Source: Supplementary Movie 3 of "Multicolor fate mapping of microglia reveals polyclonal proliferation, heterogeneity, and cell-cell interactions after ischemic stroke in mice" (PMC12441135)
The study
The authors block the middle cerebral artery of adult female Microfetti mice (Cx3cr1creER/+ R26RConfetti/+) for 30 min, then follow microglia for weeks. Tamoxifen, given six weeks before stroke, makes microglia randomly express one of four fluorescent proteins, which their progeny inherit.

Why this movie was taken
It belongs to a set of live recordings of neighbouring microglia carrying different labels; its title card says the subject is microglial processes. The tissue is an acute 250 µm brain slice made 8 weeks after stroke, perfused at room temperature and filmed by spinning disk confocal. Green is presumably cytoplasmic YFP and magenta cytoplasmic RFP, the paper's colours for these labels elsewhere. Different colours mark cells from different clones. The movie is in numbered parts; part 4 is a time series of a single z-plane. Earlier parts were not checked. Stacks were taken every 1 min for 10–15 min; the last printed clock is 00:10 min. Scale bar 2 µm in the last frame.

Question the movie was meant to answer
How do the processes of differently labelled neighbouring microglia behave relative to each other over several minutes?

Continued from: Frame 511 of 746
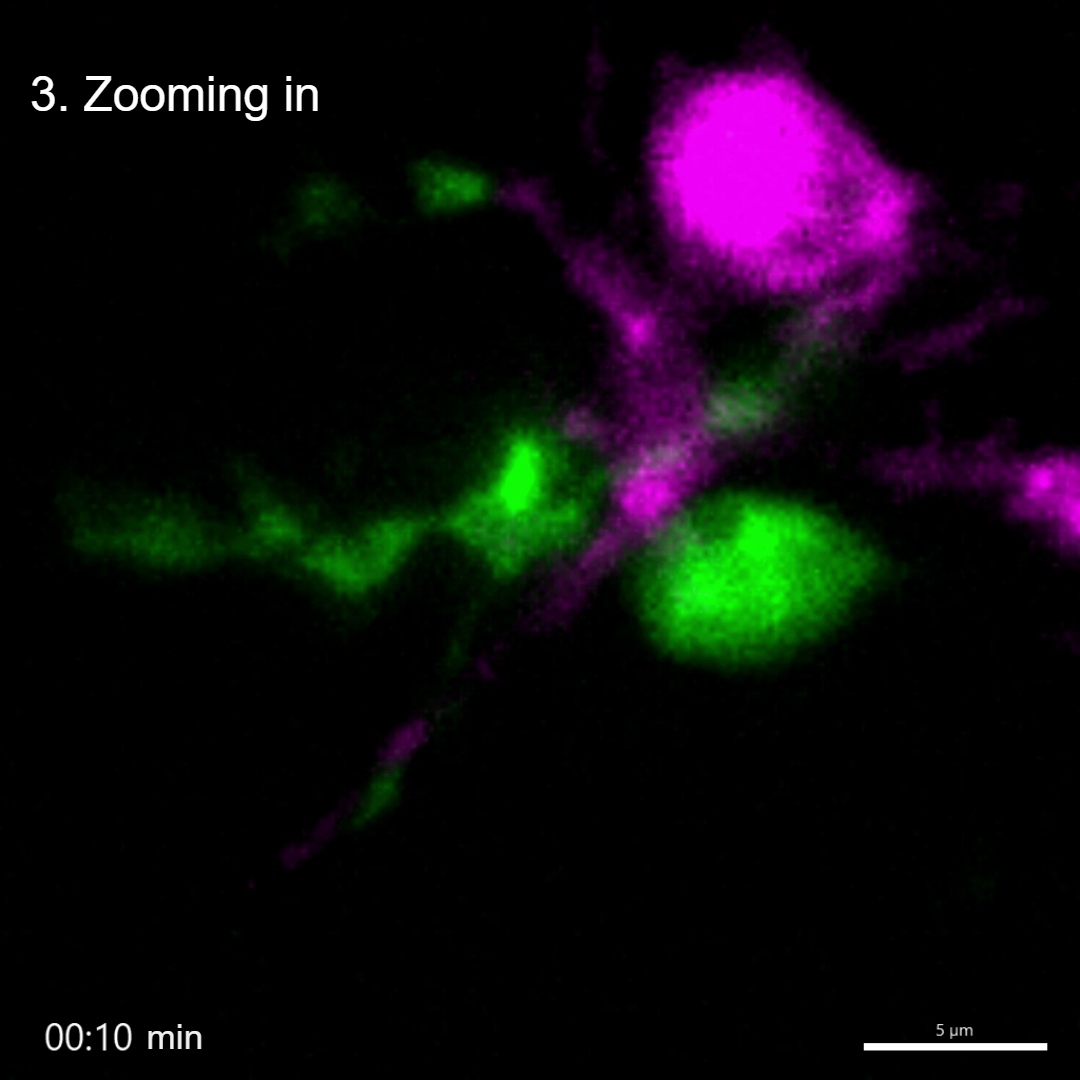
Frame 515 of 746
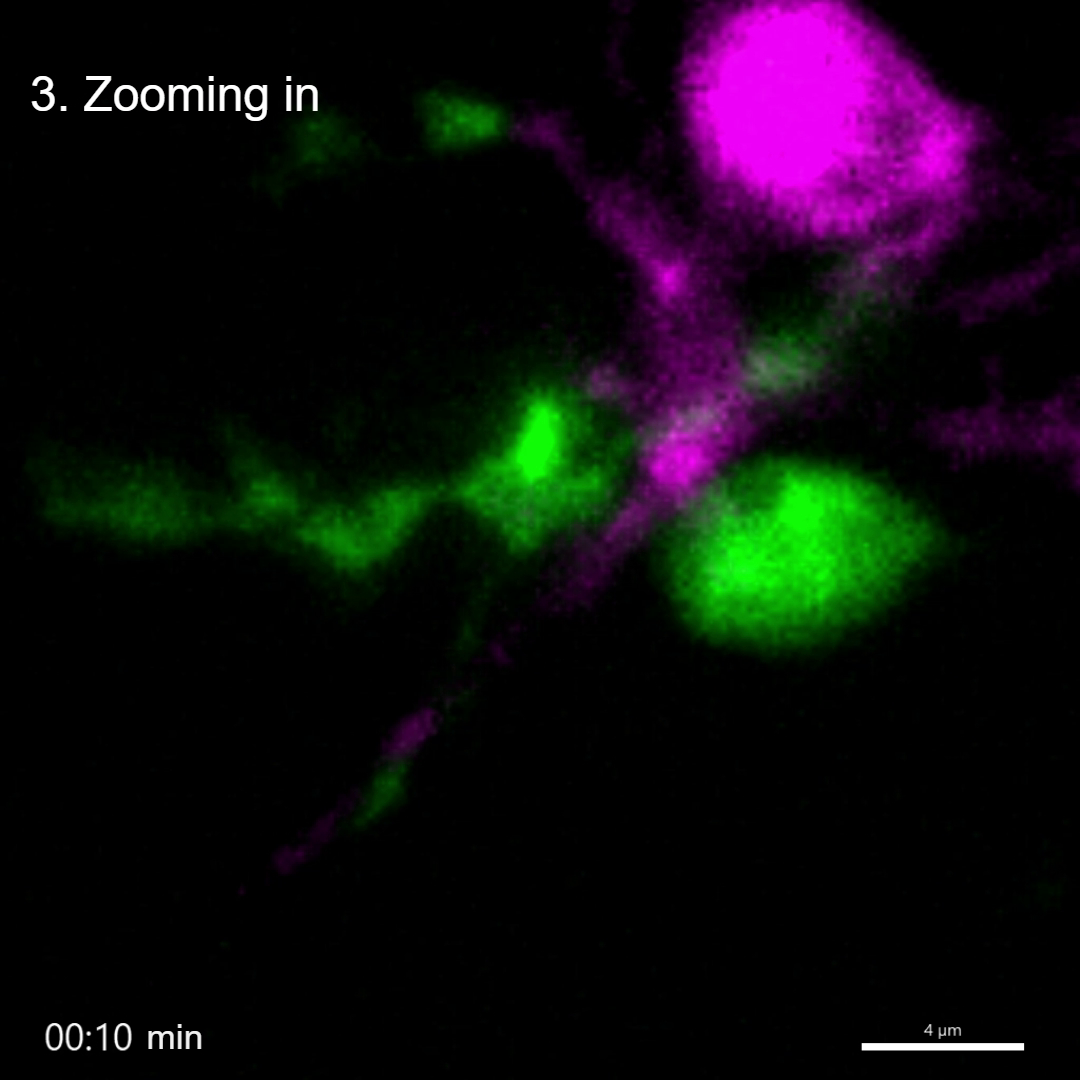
Neither microglia changes here. The clock stays at 10 min and the same optical section is enlarged by about another tenth, with the YFP segment still between the same RFP pieces of the thin process. The still image therefore adds no evidence on whether these contacts last or on which cell is following the other.

The closer view does weaken one earlier suggestion, that the RFP hub indents the YFP soma at its dim notch. The notch, about 1 µm across, keeps weak YFP and shows no clear RFP inside it, while the slight mixing of the two signals lies along the soma edge between notch and hub. A vacuole or other organelle that excludes YFP now seems more likely, although an unlabelled structure or a dent centred at another depth could look the same. The hub and YFP soma still abut closely, but nothing here shows one cell deforming the other.

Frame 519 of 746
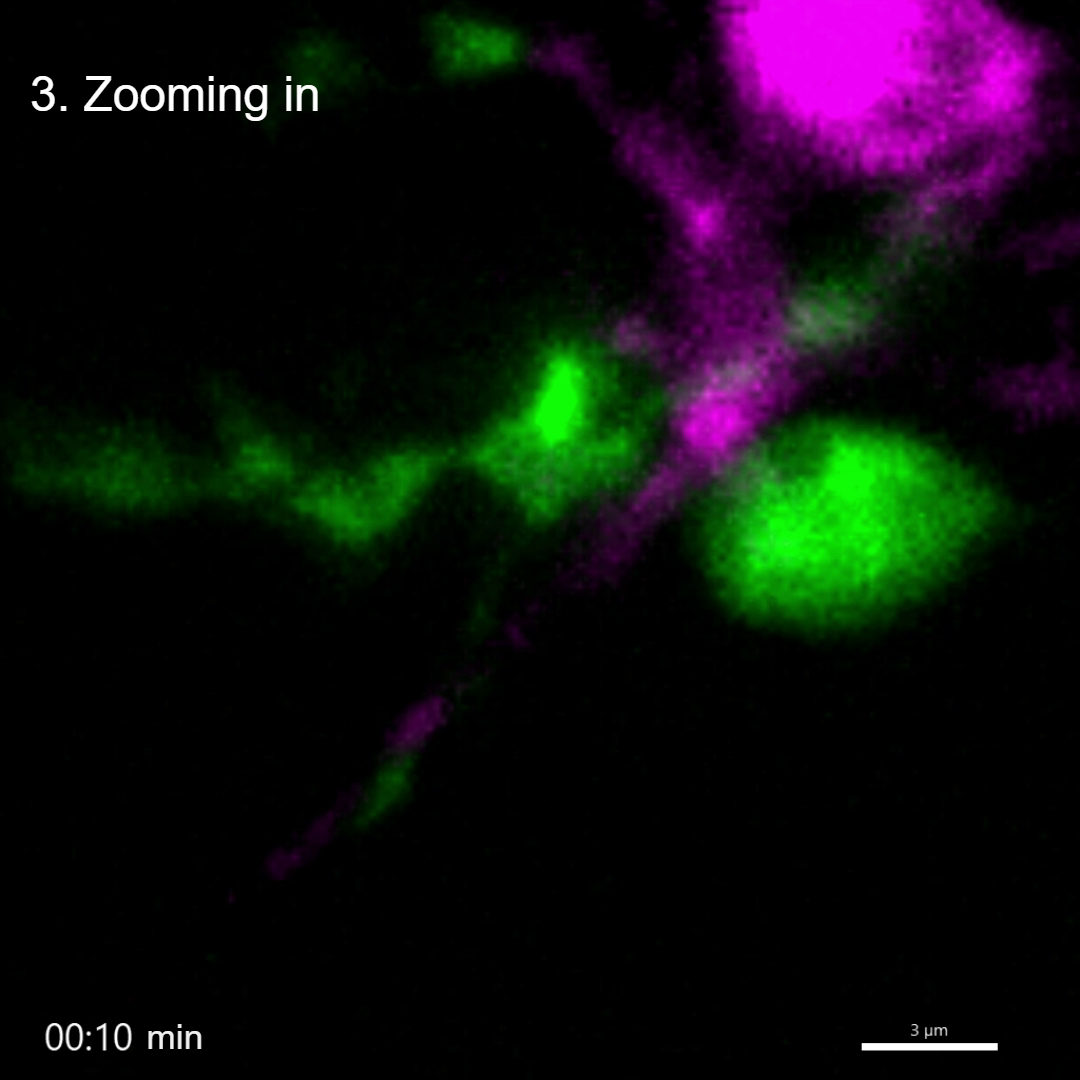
Neither microglia changes here. The clock stays at 10 min and the same optical section is only enlarged by about another tenth, so the RFP soma is passing out of view, not retracting, and the contacts gain no new evidence of persistence.

The closer view suggests how the faint YFP process beneath the RFP soma may connect to its cell. Mixed signal forms a band roughly 1.5 µm long on the soma-facing side of the hub, in line with the YFP swelling at one end and nearly meeting the dim rim of the YFP branch at the other. The YFP microglia therefore probably passes one process over or under the hub and then on along the RFP branch, so crossing and running alongside may both be right. Axial blur could bridge two separate YFP pieces in the same way, and overlap of soluble labels would not mean that the two cytoplasms mix.

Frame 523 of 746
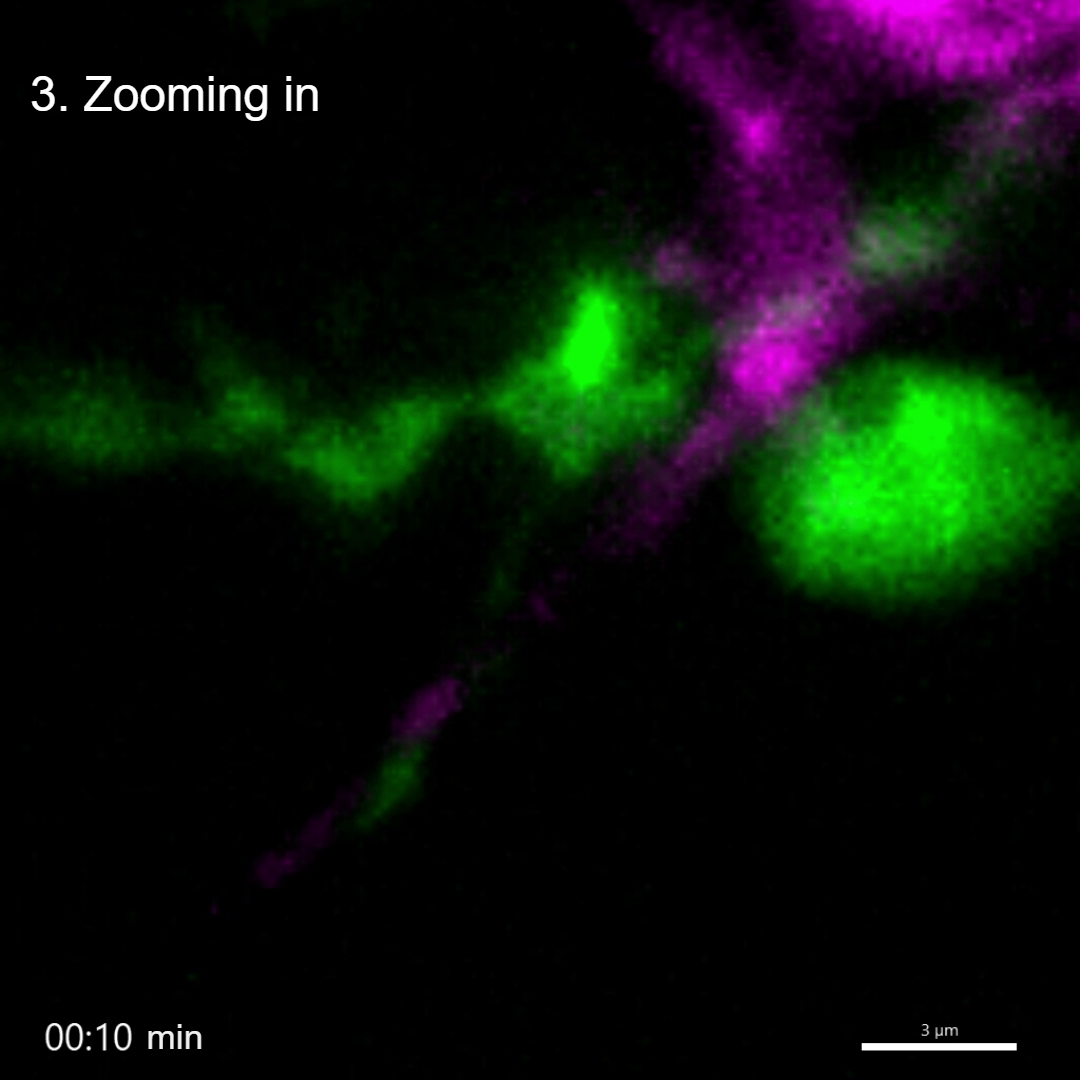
Neither microglia changes here. The clock stays at 10 min and the same optical section is only enlarged by about an eighth. More of the RFP soma leaves the view, but the mixed band at the hub and the YFP segment on the thin process keep their places, so the still image cannot show whether the contacts last.

The closer view adds one small candidate contact. The RFP hub carries a pale knob, about 1 µm across and joined to it by weak signal, which points toward the upper edge of the YFP branch and contains some mixed signal. It could be a short protrusion touching that branch, as filopodia do when microglia sample their surroundings, or an RFP process cut across as it passes through this plane. YFP blurred from the bright branch nearby could account for the mixing, so membrane contact is unproven.

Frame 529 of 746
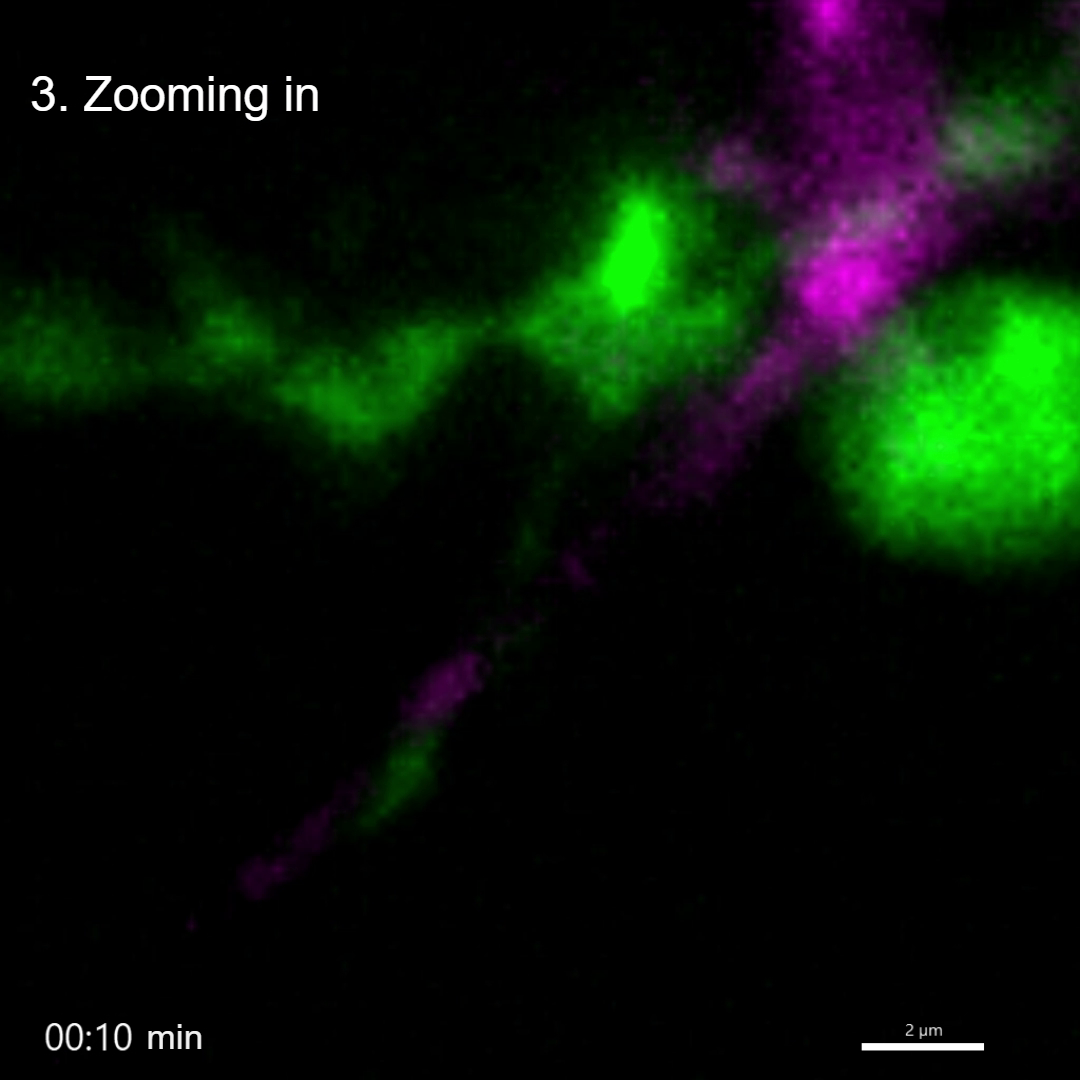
Neither microglia changes here. The clock stays at 10 min and the same optical section is only enlarged by about a fifth, so the YFP soma is leaving the view, not moving, and the contacts gain no evidence of persistence.

The closer view adjusts one reading of the thin process: the two clones do not simply alternate along it. The far RFP piece appears to begin beside the YFP segment, overlapping it lengthwise by roughly 1 µm, so the two processes probably run side by side there. That fits following, winding or a shared unlabelled track better than a chance crossing, although the offset is close to the resolution limit.

RFP also becomes much dimmer from the hub to this far stretch. A finer branch holds less soluble protein per optical volume, so the gaps are more likely thin or out-of-plane stretches than breaks in the process.

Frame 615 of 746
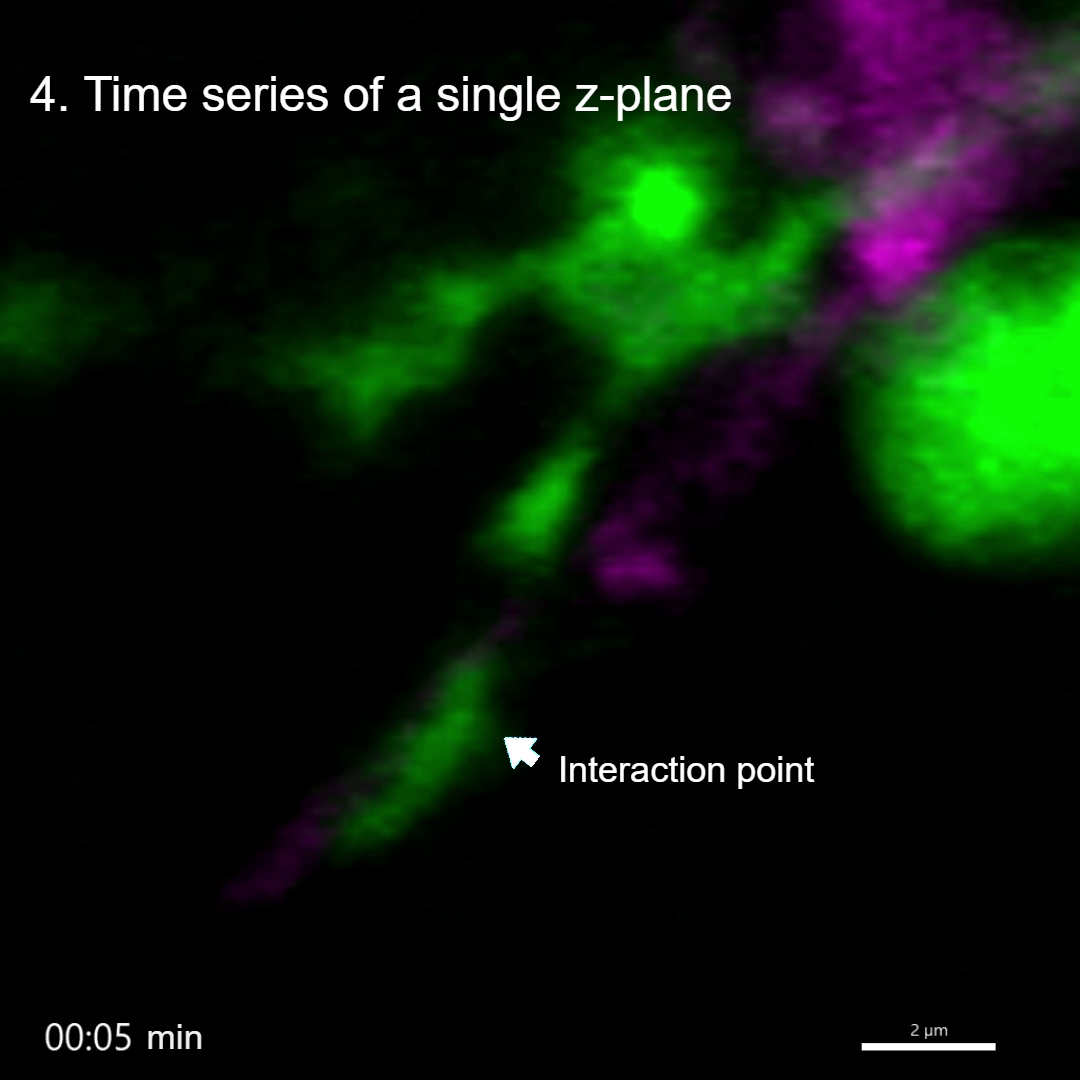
The YFP microglia lays a process directly against its RFP neighbour's process, which keeps its reach. Followed from 0 to 5 min in one optical plane, the RFP process first runs alone, with only a short YFP spur from the YFP branch pointing toward it. YFP appears beside the middle of the RFP process at 1 min, spreads fastest by 2 min, then slows, reaching about 3.5 µm long. The RFP tip stays within roughly a micrometre of its start, so contact does not trigger prompt withdrawal. RFP dims where YFP settles, and at 2 min farther out too. It also dims in the flattened view, so the RFP process probably thins rather than simply tilting out of this plane.

In this plane the YFP segment seems to precede its link to the YFP branch: a thread shows clearly at 3 min and a bright swelling along it at 4 min. The flattened view held a faint thread joining the two from the start, so the tip grew out on a stalk lying partly above or below this plane, and cytoplasm then filled that stalk. This supports real growth, as suggested earlier. Slight focus drift may add to the brightening of other branches, but the cell bodies and hub stay at nearly one level.

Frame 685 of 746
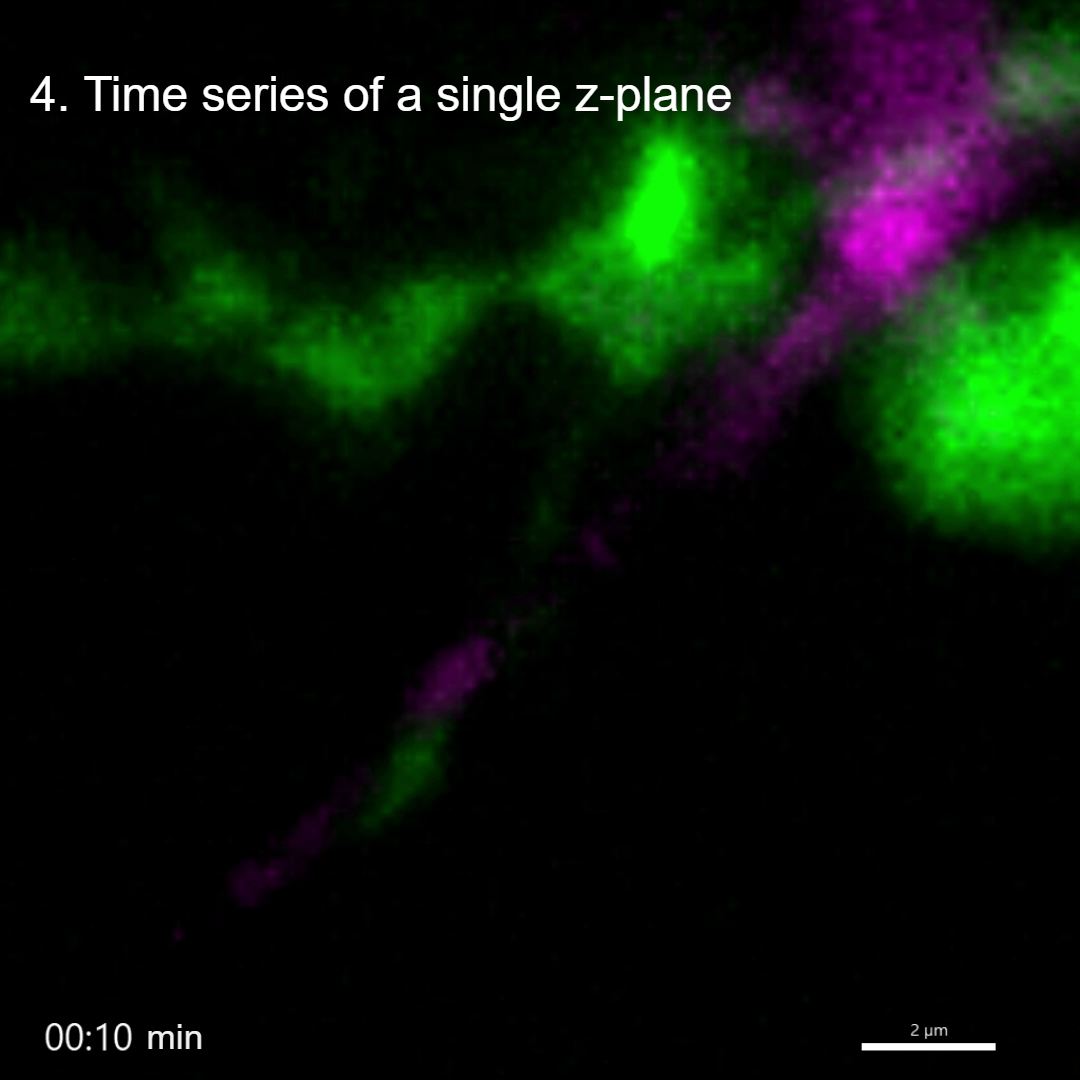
The YFP microglia thins its process beside the RFP process within a minute, while its neighbour holds its reach. The stalk empties first, its bright swelling shrinking to a spot between 5 and 6 min as the far segment brightens and advances toward the RFP tip; cytoplasm passing outward along the process would look like this. The far segment then dims to a faint sliver by 7 min, its end slipping back by about 1 µm, and leaves a brighter piece of about 1.5–2 µm at 10 min. A fine YFP thread still links that piece to the branch at 10 min, so the process has withdrawn only partly.

RFP becomes continuous where YFP had been, and its tip gains nearly 1 µm by 8 min, then falls back. This shows that the RFP process is not lost on contact and suggests that the pair shift or change thickness beside each other. Meanwhile the YFP branch shows a side branch of about 2 µm at 6–8 min, which is the lower arm of the cup seen in the flattened view, suggesting selective exploration.

Between 8 and 9 min that side branch and the RFP foot fade together. Both also fade in the flattened view while the hub stays at the same level, so both cells probably withdrew or thinned these protrusions, with little help from focus drift.

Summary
Microglia sample brain tissue with actin-driven processes while their bodies usually stay put; in other work, neighbours mostly keep separate territories. Here, two microglia with different inherited labels, presumably YFP and RFP, have bodies only about 11–12 µm apart and interlocking branches. Both bodies stay in place from 0 to 10 min while their processes remodel. The RFP cell already reaches past its neighbour at 0 min. A YFP process grows out on a faint stalk, lies beside that thin RFP process at 1 min, covers about 3.5 µm of it by 5 min and brightens toward its tip by 6 min. Between 6 and 7 min it loses about half or more of its signal and its tip slips back by 1–1.5 µm. A thin process, with a brighter piece of about 1.5–2 µm, remains at 10 min, still joined to its cell. The RFP process keeps most of its reach throughout. Elsewhere, protrusions grow while others shrink, and an RFP branch condenses into a bulb and spreads again. Optical sections at 10 min, scanned down and partly back, show processes of both clones meeting in shared planes. Tilting and thinning explain some changes within one plane, but the main gains and losses also appear in the flattened view.

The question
The movie answers this partly. Differently labelled processes can come side by side, run along the same line and partly withdraw within minutes, without prompt withdrawal of both. The flattened series (frames 123–273) shows YFP growing and then thinning beside a persistent RFP process. The depth series (287–459) shows that several close approaches share a plane, and the single-plane series (529–685) repeats the sequence at the marked point. This favours one-sided, partly reversible sampling over mutual repulsion or an unchanging bond. Membrane contact, signalling and who follows whom remain unresolved, because the labels are cytoplasmic, sampling is once a minute, and this is one pair in a slice.

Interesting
First, YFP grows along the RFP process's path, and its stalk swells at 4–5 min, then empties as the far segment brightens. The pair may follow each other or a shared unlabelled axon or vessel, with cytoplasm moving outward along the YFP process. I am moderately sure of the shared path, less so of flow. Membrane labels, axon and vessel stains, and faster volumetric imaging would test this.

Second, a YFP cup forms by 6 min, opens by 7 min and loses its lower arm by 9 min, and at 10 min an RFP branch curves around a YFP ending. These could be attempted phagocytosis or simply branch shape; confidence is low, since no cargo is seen inside the YFP cup and the YFP ending is not seen sealed inside RFP. Labelled debris, a phagosome marker or electron microscopy would help.

Third, the cell bodies lie unusually close for different labels, suggesting that lineages mix after stroke. I am fairly sure of the closeness, but not of its cause. Comparing spacing with uninjured tissue, and imaging the same cells repeatedly in vivo, would separate migration from proliferation.

